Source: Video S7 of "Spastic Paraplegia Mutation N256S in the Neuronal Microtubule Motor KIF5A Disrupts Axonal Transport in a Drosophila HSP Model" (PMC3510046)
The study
The authors build a Drosophila model of hereditary spastic paraplegia type 10, linked to mutations in the kinesin-1 heavy chain KIF5A. They express fly kinesin heavy chain (Khc) carrying N262S, the equivalent of human N256S, in motoneurons and test what it does to axons, synapses and behaviour.

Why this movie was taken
It is one of four matching movies (control, Khc wt, Khc N262S, and both together). This one is the combined genotype: Khc wt and Khc N262S co-expressed with the motoneuron driver D42-Gal4 at 29°C. Mitochondria in motoneurons are labelled with mito-GFP, in a nerve of an anaesthetised living larva. Single panel; the colours appear to be a false-colour intensity scale (black/blue dim, yellow/white bright), but no key is given. According to the methods, a 20 µm nerve segment was bleached first so that mitochondria entering it are easier to see, and 10-plane confocal stacks were recorded at 100 stacks per 426 s (about 4.3 s each). Playback is 15 fps. No clock or scale bar; whether each frame is one stack, and which side faces the cell body, are not stated.

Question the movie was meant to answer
How do mitochondria move along the nerve in larvae expressing both forms of Khc, in each direction, how many and how fast?

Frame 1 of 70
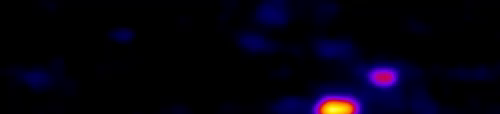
The motor axons in this larval nerve depend on mitochondria hauled over long distances along microtubules. In fly axons, microtubule plus ends point toward the synapse. Kinesin-1, a dimer of Khc heavy chains linked to mitochondria through Milton and Miro, drives outward transport, and dynein carries mitochondria back to the cell body. The N262S change lies in the Khc motor domain, and because Khc works in pairs, one mutant subunit could hamper a normal partner. Adding wild-type Khc therefore probably tests whether more normal subunits dilute that effect, producing more healthy dimers and restoring traffic, perhaps in both directions, since kinesin and dynein transport are often interdependent.

At the start, the bleached stretch holds few mitochondria that still carry strong mito-GFP: one very bright body at the edge of the nerve segment and a smaller, weaker one nearby. They may have entered after bleaching or escaped it, and the brighter could be a large mitochondrion or several clustered together. The faint patches elsewhere are probably bleached resident mitochondria or organelles in other axons, so the dark space reflects bleaching rather than axons empty of mitochondria. A single frame cannot show which are moving, or which way the synapse lies.

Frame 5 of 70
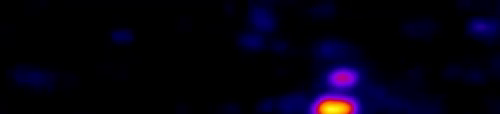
Motors are carrying the smaller mitochondrion along its axon: it travels steadily in one direction, moving at every step with one longer advance between frames 3 and 4, until it lies almost beside the brightest body. Because that body and most faint mitochondria hold their places apart from slight jitter, whole-nerve drift cannot explain the run. Sustained movement like this suggests one motor type, kinesin-1 or dynein, keeps control of the cargo, but the unknown nerve orientation leaves open which.

A second, dimmer mitochondrion enters from the end of the segment that the first is moving away from. It appears at frame 3, moves inward by frame 4, then barely advances, perhaps the start of a pause, which is common in mitochondrial transport. Its arrival shows cargo still being delivered into the bleached stretch in this combined genotype. The brightest body is probably docked or stalled, possibly in a different axon from the moving one.

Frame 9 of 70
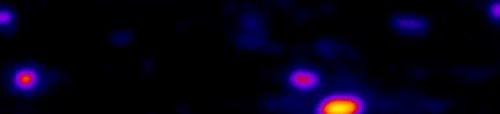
Motors are now carrying mitochondria both ways along the nerve. A bright mitochondrion appears at the end opposite the earlier entry point in frame 8 and is fully inside one frame later, heading against the two already travelling. Because axonal microtubules share one polarity, kinesin-1 probably drives one stream and dynein the other, though the nerve's orientation still hides which is which. So neither direction is abolished in this combined genotype, but one step by the newcomer is too little to compare speeds.

The first mitochondrion continues its run past the brightest body, which only shifts back and forth, so that body does not block it; the two may lie in separate axons. The dimmer entrant did not settle into a lasting pause: it moves on, slows, then makes a long advance between frames 8 and 9. Such uneven progress probably reflects changing motor engagement or brief obstacles. Two further mitochondria show at opposite ends, apparently just arriving.

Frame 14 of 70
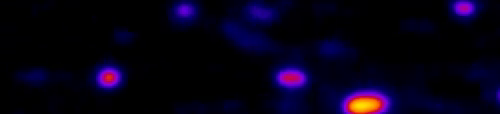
Each mitochondrion is being driven by its own motors at its own pace. Of the two travelling in the second direction, the dim one enters later, overtakes the brighter one around frame 11 and covers more than twice the distance, while the brighter slows almost to a halt between frames 12 and 13 before moving on. The opposing stream is just as uneven: the dim early entrant runs steadily, the latest arrival creeps in, and the first mitochondrion, previously a steady runner, nearly stops and barely inches on.

Such differences probably reflect motor number, opposing motors or local obstacles. If one stream is kinesin-driven, mixed normal and mutant Khc dimers could contribute, but this movie alone cannot show that.

The brightest body, which had only jittered, makes a clear step in frame 14 in the second direction. Neighbours do not shift with it, so it was probably paused rather than firmly docked, though one step does not yet make a run.

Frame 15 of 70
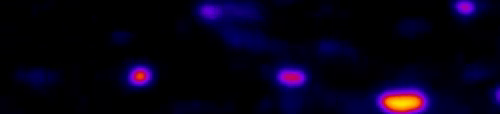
Motors have now taken firm hold of the brightest body: it makes another long step in the second direction, the longest of any clearly tracked mitochondrion in this interval. Two steps in a row suggest that it has left its pause and begun a run. Its bulk does not slow it; a large mitochondrion or cluster could recruit many motors, though size alone does not set speed. It looks more elongated, perhaps stretched by pulling or smeared by moving during the stack.

The bright mitochondrion that had nearly halted is also running again in that direction. The first mitochondrion now holds its place and the bright one near the opposite entry end barely shifts, so the nerve itself is not sliding and these two are probably paused.

Near the nerve's other edge, the dim fast mitochondrion apparently advances toward a fainter one coming the other way. Their signals nearly merge, so their identities are uncertain; they may simply be passing in separate axons.

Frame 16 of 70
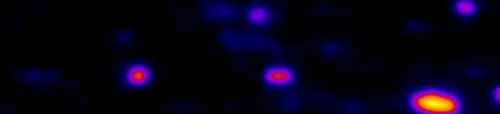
Motors keep the brightest body running: it makes a third successive advance in the second direction, confirming that its long stay was a pause and not permanent docking. The dim mitochondrion probably travels even farther in the same direction, coming out beyond the fainter one it was approaching, whose signal now lies behind it. This supports passing over fusion, on separate microtubules or in separate axons, though these identities remain tentative.

The mitochondrion in mid-segment, probably the first one tracked, resumes a modest advance the opposite way, so its stop was also a pause. Meanwhile the bright mitochondrion that had restarted last frame hardly shifts, and the one near the opposite entry end holds its place. The motors on each cargo therefore seem to start and stop independently, as known from axonal transport elsewhere. Both directions remain active in this combined genotype, but a single interval cannot show how well wild-type Khc offsets N262S.

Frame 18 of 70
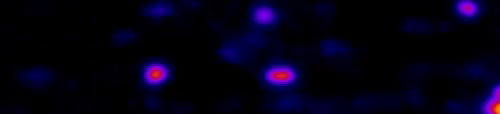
Motors carry the brightest body almost out of the segment in the second direction: it advances again in frame 17, and by frame 18 only its trailing end remains. Five successive advances after a long pause make this a sustained run, probably with one motor type dominant. At the exit its signal overlaps a smaller mitochondrion waiting there, which is no evidence of fusion.

Near the opposite edge of the nerve, the faint mitochondrion makes two long steps in the first direction, away from the dim one. That strengthens the reading that they passed each other. The dim one, previously fast, advances slightly and then stops, so quick runners also pause here.

The bright mitochondrion that had stalled holds still through frame 17, then steps forward again in the second direction, a stop-and-go pattern. The mid-segment one and the one near the exit end barely shift. Traffic both ways thus persists beside pausing cargo, but pauses alone cannot be attributed to N262S.

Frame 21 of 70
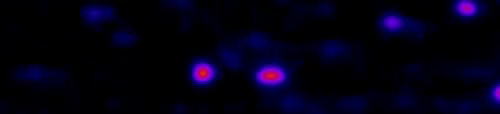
Motors carry the brightest body out of the segment by frame 19, completing its run in the second direction. The small mitochondrion at the exit stays behind, so their overlap was a meeting or passing, not fusion.

The dim mitochondrion near the nerve's edge stays paused through frame 19, then makes two long, nearly equal advances in the second direction. Its quick return to speed suggests that its pause was a reversible loss of motor drive or a brief obstacle, rather than lasting motor failure. The bright stop-and-go mitochondrion creeps, then takes a long step in frame 21.

In the first direction, the faint mitochondrion moves in every frame, slowing after frame 19, and passes a stationary neighbour. The mid-segment one makes only one short advance, in frame 20, and the bright one near the exit end holds still. In this combined genotype, motors can therefore restart cargo at full stride, although how often they do so needs comparison with the matching movies.

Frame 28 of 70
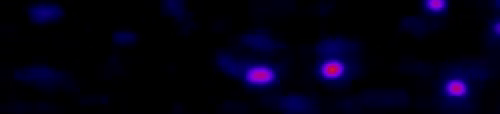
Motors carry two mitochondria past each other in mid-segment. The bright stop-and-go one keeps moving in the second direction, slows as it nears the mid-segment mitochondrion, overlaps it in frame 26 and comes out beyond it, then makes its longest step in frame 28. The peak signal occurs only during overlap, and both re-emerge with their earlier round and elongated forms, so passing fits better than lasting fusion. The slowing could reflect crowding in a shared axon, but a brief contact cannot be excluded.

The dim mitochondrion runs to the exit by frame 26, where signal remains, so it has probably paused there. In the first direction, the small mitochondrion that waited at that end now enters. Its bright neighbour restarts for two steps, then nearly stops, the mid-segment one creeps to a halt, and the faint one runs until frame 27. Both streams therefore still restart stalled cargo in this combined genotype, though their pauses are not synchronised.

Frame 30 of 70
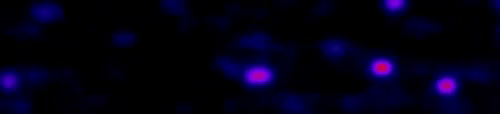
Motors drive the stop-and-go mitochondrion through another long advance in the second direction in frame 29, then their progress nearly fails in frame 30, when it moves only about a seventh as far. No bright mitochondrion touches it there, so the slowdown does not require visible crowding, which weakens that explanation for its earlier slowing. Motor detachment, engagement of the opposing motor, or an obstacle such as a bleached organelle could each be responsible.

In the first direction, the bright mitochondrion that had nearly stopped near the exit end restarts along the nerve's edge, with two similar steps, so that stop too was a pause. The small one that had waited at the exit only creeps, slowing further, while the elongated mid-segment one stays paused.

A new mitochondrion, about a third as bright as the stop-and-go one, appears in frame 30 at the end where second-direction cargo enters, probably a fresh delivery, though its direction is not yet shown. The signal lingering at the exit fades, so the dim runner has probably left.

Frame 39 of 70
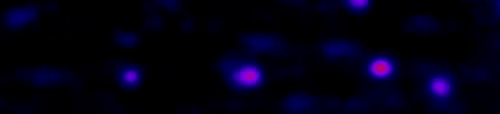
Motors carry the mitochondrion that had just entered well into the segment in the second direction, so it is a fresh delivery. It travels in bursts: it takes long steps in frames 31 and 33 and a somewhat shorter one in frame 35, each followed by a smaller advance, and almost stops after frame 36. No bright organelle blocks it, so its motors probably detached, met opposing dynein or kinesin, or reached an unseen obstacle.

Ahead of it, the stop-and-go mitochondrion holds still throughout, its longest stop recently; frame 30 was therefore the start of a pause. In the first direction, the one at the nerve's edge loses its steady run and only edges on, and the small one that had waited at the exit end hardly moves. The mid-segment mitochondrion makes one short advance between frames 33 and 35 and goes from elongated to rounder, perhaps by shortening or rotating. A faint one near the first-direction exit makes a single step around frame 37.

Pausing now dominates both streams, but with so few cargoes this cannot be attributed to N262S.

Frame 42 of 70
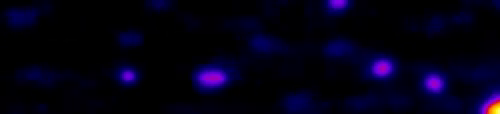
Motors have restarted two paused mitochondria, so the recent lull was reversible. The mid-segment one moves in every frame, with a long step to frame 40, a short one to 41 and a longer one again to 42. It ends stretched along the axon, perhaps pulled out by its motors or smeared by moving during the stack. The one at the nerve's edge holds until frame 40, then speeds up over two steps. Both travel the same way, apparently the first direction, as one of these two motors regains control.

A very bright mitochondrion or cluster appears in frame 41 at the end these two are leaving and is brighter within the field by 42. It is probably entering the same way. It rivals the brightest body seen earlier, but brightness alone cannot show whether that one has returned.

The other bright mitochondria hold or barely shift, so the nerve is not sliding. In this combined genotype, delivery thus continues while other cargo waits.

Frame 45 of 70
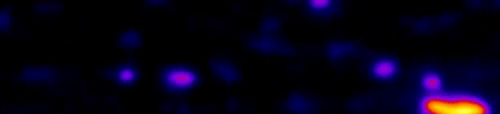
Motors bring the very bright body fully into the segment by frame 45, confirming that it enters in the first direction. It advances at every step, faster after frame 43. It is much longer than the other mitochondria and has two intensity peaks, so it is probably a long mitochondrion or a cluster hauled together, though its brightness exaggerates its size. The brightest body left through this same end, so a return after reversal is possible but unproven. The small mitochondrion beside its path barely shifts, so they are probably on separate tracks or in separate axons.

The mid-segment mitochondrion takes two long steps, then slows. It stays elongated in the slow step, making motion smear a weaker explanation for its shape. A faint, probably bleached neighbour stays behind it. The one at the nerve's edge now runs with nearly even steps, while three bright mitochondria remain paused. First-direction traffic therefore dominates this interval, without any second-direction run.

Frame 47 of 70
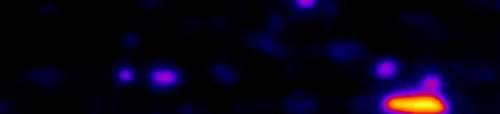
Motors keep hauling the very bright body inward in the first direction, but it slows: its step to frame 47 is only about two-thirds of the step to frame 46. Its two intensity peaks give way to one, so the earlier pair is weaker evidence for a cluster; part of the body then lay outside the field. It slides past the small mitochondrion beside it, which holds its place as their glow merges. That supports separate tracks or axons over attachment, and the bright halo alone could explain the bridge.

The mid-segment mitochondrion takes one more long step, then almost stops in frame 47, short of the small paused one ahead, so visible contact is not needed to halt it. It stays elongated while nearly still, which argues further against motion smear. The one at the nerve's edge runs on in short, even steps. The other bright mitochondria stay paused, so traffic still runs only in the first direction, and again too few cargoes move to infer an effect of N262S.

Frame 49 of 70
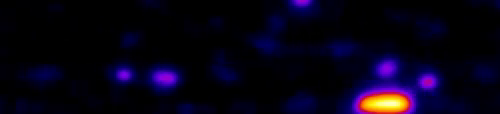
Motors speed the very bright body up again in the first direction: its step to frame 48 is shorter still, but the one to frame 49 is nearly twice as long. The slowing was therefore temporary, perhaps a brief obstacle or opposing pull, with the dominant motor type keeping hold of the cargo. Its rear gains on its front, so the body becomes shorter as its peak brightens, which fits a flexible mitochondrion or cluster drawing together, though tilt or focus could do the same.

The small mitochondrion beside its path emerges as a separate round organelle once the body has passed, confirming that their bridge was overlapping glow. It edges slightly the same way in frame 49, too little to call a run. The body now passes the paused stop-and-go mitochondrion without shifting it.

The one at the nerve's edge loses its even pace, nearly stopping before a short step. The mid-segment mitochondrion stays paused and elongated, so first-direction movement now rests mainly on one cargo.

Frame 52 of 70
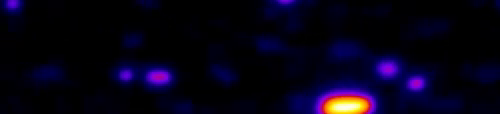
Second-direction delivery resumes: a bright mitochondrion shows at the entry end in frame 51 and is inside by frame 52, the first clear arrival from there since frame 30. The lull therefore did not mean that this motor type had failed, though one step cannot show whether a run will follow.

In the first direction, motors carry the very bright body through two similar steps, then one nearly twice as long in frame 52. Its front and rear advance together and its length hardly changes, so the acceleration is movement of the whole cargo rather than stretching. The small mitochondrion it passed keeps creeping the same way in every frame, so its earlier shift did begin slow transport, perhaps with weak or intermittently engaged motors.

The mid-segment mitochondrion ends its pause with a short step in frame 52. The one at the nerve's edge speeds up to frame 51, then stops, perhaps slipping back slightly. The stop-and-go mitochondrion stays put, so the others' movement is not nerve drift.

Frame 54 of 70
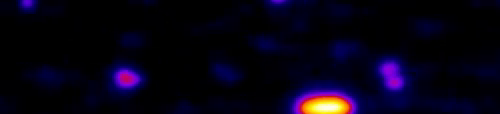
Motors bring two pairs of mitochondria into contact or overlap. The mid-segment mitochondrion restarts fully in the first direction, with a modest step and then apparently a much longer one that carries it onto the small paused organelle ahead. By frame 54 they form one shorter body with a brighter peak. Summed signal from overlapping organelles explains this as well as docking or fusion does; whether two bodies re-emerge will help decide.

The small mitochondrion left behind by the very bright body turns its creep into a run, its second step clearly longer than its first, and reaches the stop-and-go one. Their two peaks stay distinct and the latter hardly moves, so they are probably side by side. Transport that looked weak has therefore strengthened without a stop.

The very bright body keeps going but slows. In the second direction, the newcomer advances twice, farther the second time, confirming a run, so both streams are active again. The one at the nerve's edge only creeps.

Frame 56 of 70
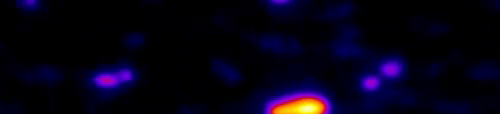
Motors pull two first-direction mitochondria clear of the paused organelles they had reached. The single bright body in mid-segment barely shifts in frame 55, then resolves by frame 56 into an elongated mitochondrion ahead and a small round one near the meeting place. The brightness falls as they separate, so summed overlap with passing now fits better than lasting fusion. The mitochondrion beside the stop-and-go one does much the same: a short step, then one about four times longer, leaving its stationary neighbour behind.

Both therefore slow beside another organelle and then break free, which hints at local crowding or shared tracks. Two cases could be coincidence, since others stalled without visible contact.

The very bright body keeps a nearly steady pace, but its rear falls behind in frame 56 and it lengthens obliquely, perhaps as motors pull its front along a bent track. The second-direction newcomer only inches forward, so its run has weakened, and the one at the nerve's edge just jitters.

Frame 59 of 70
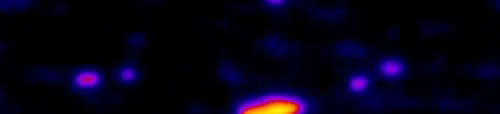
Motors keep three first-direction mitochondria moving, each with its own rhythm. The mid-segment one leaves behind the small organelle it had overlapped, opening a clear gap while that neighbour holds its place, which strengthens the case for passing over fusion. Its steps shorten each frame and it becomes rounder, with a brighter peak, by frame 59. It may be recoiling as motor tension falls, though a tilt would look similar.

The very bright body takes two short steps, then one about three times longer in frame 59, with front and rear advancing together, so its dominant motors recover quickly. The mitochondrion that escaped the stop-and-go one makes a single longer step in frame 58, then nearly stops with no bright organelle ahead; crowding is therefore not needed to halt it. The one at the nerve's edge creeps the same way.

The second-direction newcomer vanishes in frame 57. It probably slipped past the edge of the imaged strip or out of focus, so its run cannot be followed further.

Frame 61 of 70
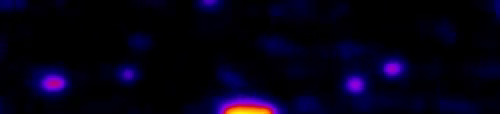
Motors restart the mitochondrion at the nerve's edge, turning its creep into the fastest movement now in view. It takes a long step in the first direction to frame 60 and a longer one to 61, so its slow phase was probably intermittent motor engagement or a temporary obstacle, not lasting failure.

The mid-segment mitochondrion stops slowing and takes two nearly equal steps the same way. It stays compact while running, which weakens my earlier idea that it rounded up because motor tension was falling; tilt or a change in focus is at least as likely.

The very bright body takes a shorter step, then a longer one. Its rear gains on its front in frame 60, but the body is partly outside the imaged strip, so shortening is uncertain. The stop-and-go mitochondrion and the small one left in mid-segment hold their places, while the mitochondrion that escaped the stop-and-go one barely creeps. Clear runs are therefore all in the first direction again.

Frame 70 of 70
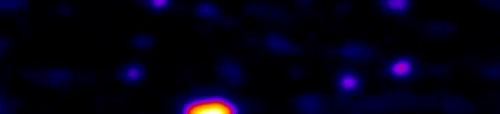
Motors complete one crossing and restore traffic both ways. The mid-segment mitochondrion keeps running in the first direction and leaves the segment by frame 65. At the opposite end, a new bright mitochondrion is inside by frame 62. It runs the same way, slows until about frame 68, then lengthens its step again.

A faint mitochondrion, tentatively followed from frame 64, crosses over a third of the segment in the second direction. It runs fast until about frame 68, then slows, and meets and passes the one at the nerve's edge. That one had stopped after frame 63 and restarts around this encounter, though a causal link is a guess.

The very bright body advances until about frame 68, then stops. The stop-and-go mitochondrion edges in the second direction, barely more than faint neighbours shift, so slow movement of the nerve probably accounts for most of it.

This combined genotype thus ends with both transport directions working, interrupted by reversible pauses. Whether wild-type Khc offsets N262S requires counts and speeds from the matching movies.

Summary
Motor axons use kinesin-1 to carry mitochondria outward and dynein to return them; here each mitochondrion starts and stops independently. Times assume one stack (about 4.3 s) per frame.

The first mitochondrion was already running by frame 5 (about 20 s), and opposing cargo entered by frames 8–9 (35 s). The brightest body paused until frame 13, then ran out of the segment in the second direction by frame 19 (80 s). Two mitochondria met in mid-segment and separated around frames 26–28 (115 s). Pausing dominated by frames 31–39 (130–165 s), in both directions. First-direction runs resumed by frame 42, and a very bright body entered around frame 41 (170 s). The first mitochondrion left by frame 65 (275 s).

Transport thus persisted both ways, with reversible pauses for many cargoes, while two mitochondria stayed nearly still to the end, apart from a slow shift shared with faint resident organelles.

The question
Partly answered. Mitochondria move both ways in larvae expressing both Khc forms: roughly six can be followed in each direction, with several identities tentative. Frames 8–28 show both streams best; first-direction runs dominate frames 40–50 and most later runs, with a second-direction newcomer in frames 51–54 and a faint runner from 64.

Speed varies from near zero to long steps. The very bright body crosses about a quarter of the field between frames 52 and 70 (roughly 77 s); the faint late runner crosses more than a third within six frames (about 26 s). Without a scale or orientation, absolute speeds and the names anterograde and retrograde cannot be given.

The matching movies put this one in between: about six distinct labelled bodies per frame here, against roughly 14 in control, 17 with Khc wt alone and one or two with N262S alone, where only two long runs stand out, both the same way. That fits partial relief of N262S by wild-type Khc, mainly in how many mitochondria move. In cultured mouse neurons, KIF5A N256S likewise lowers the frequency of neurofilament movement both ways (PMC3000839). One nerve per genotype, with possibly different brightness scaling, cannot prove rescue; that needs flux counts from many nerves.

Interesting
1. Long stops. The stop-and-go mitochondrion stays near one site from frame 30, and another second-direction cargo from about frame 36, while others pass. This could mean anchoring, or weaker drive by one motor type. A small first-direction mitochondrion also hardly moves for about 80 s (frames 30–48), and the Khc wt movie contains a long-lasting stationary one too, so neither a direction bias nor an effect of N262S is supported. Test: kymographs across all four genotypes, with the cell-body side marked.

2. Possible return of the brightest body. It leaves by frame 19, and a similarly bright body enters through the same end around frame 41. This could be reversal, with the other motor taking over, or a different cargo. The later body is about one and a half times as long, which favours a different cargo unless it joined another. Low confidence. Test: photoconvert single mitochondria and image a longer nerve.

3. Slowing beside neighbours. Mitochondria slow during meetings around frames 26 and 54–55, then break free. This suggests crowding on shared tracks, but others stall alone. Low to moderate confidence. Test: label single axons and microtubules, and compare pause rates near and away from other mitochondria.

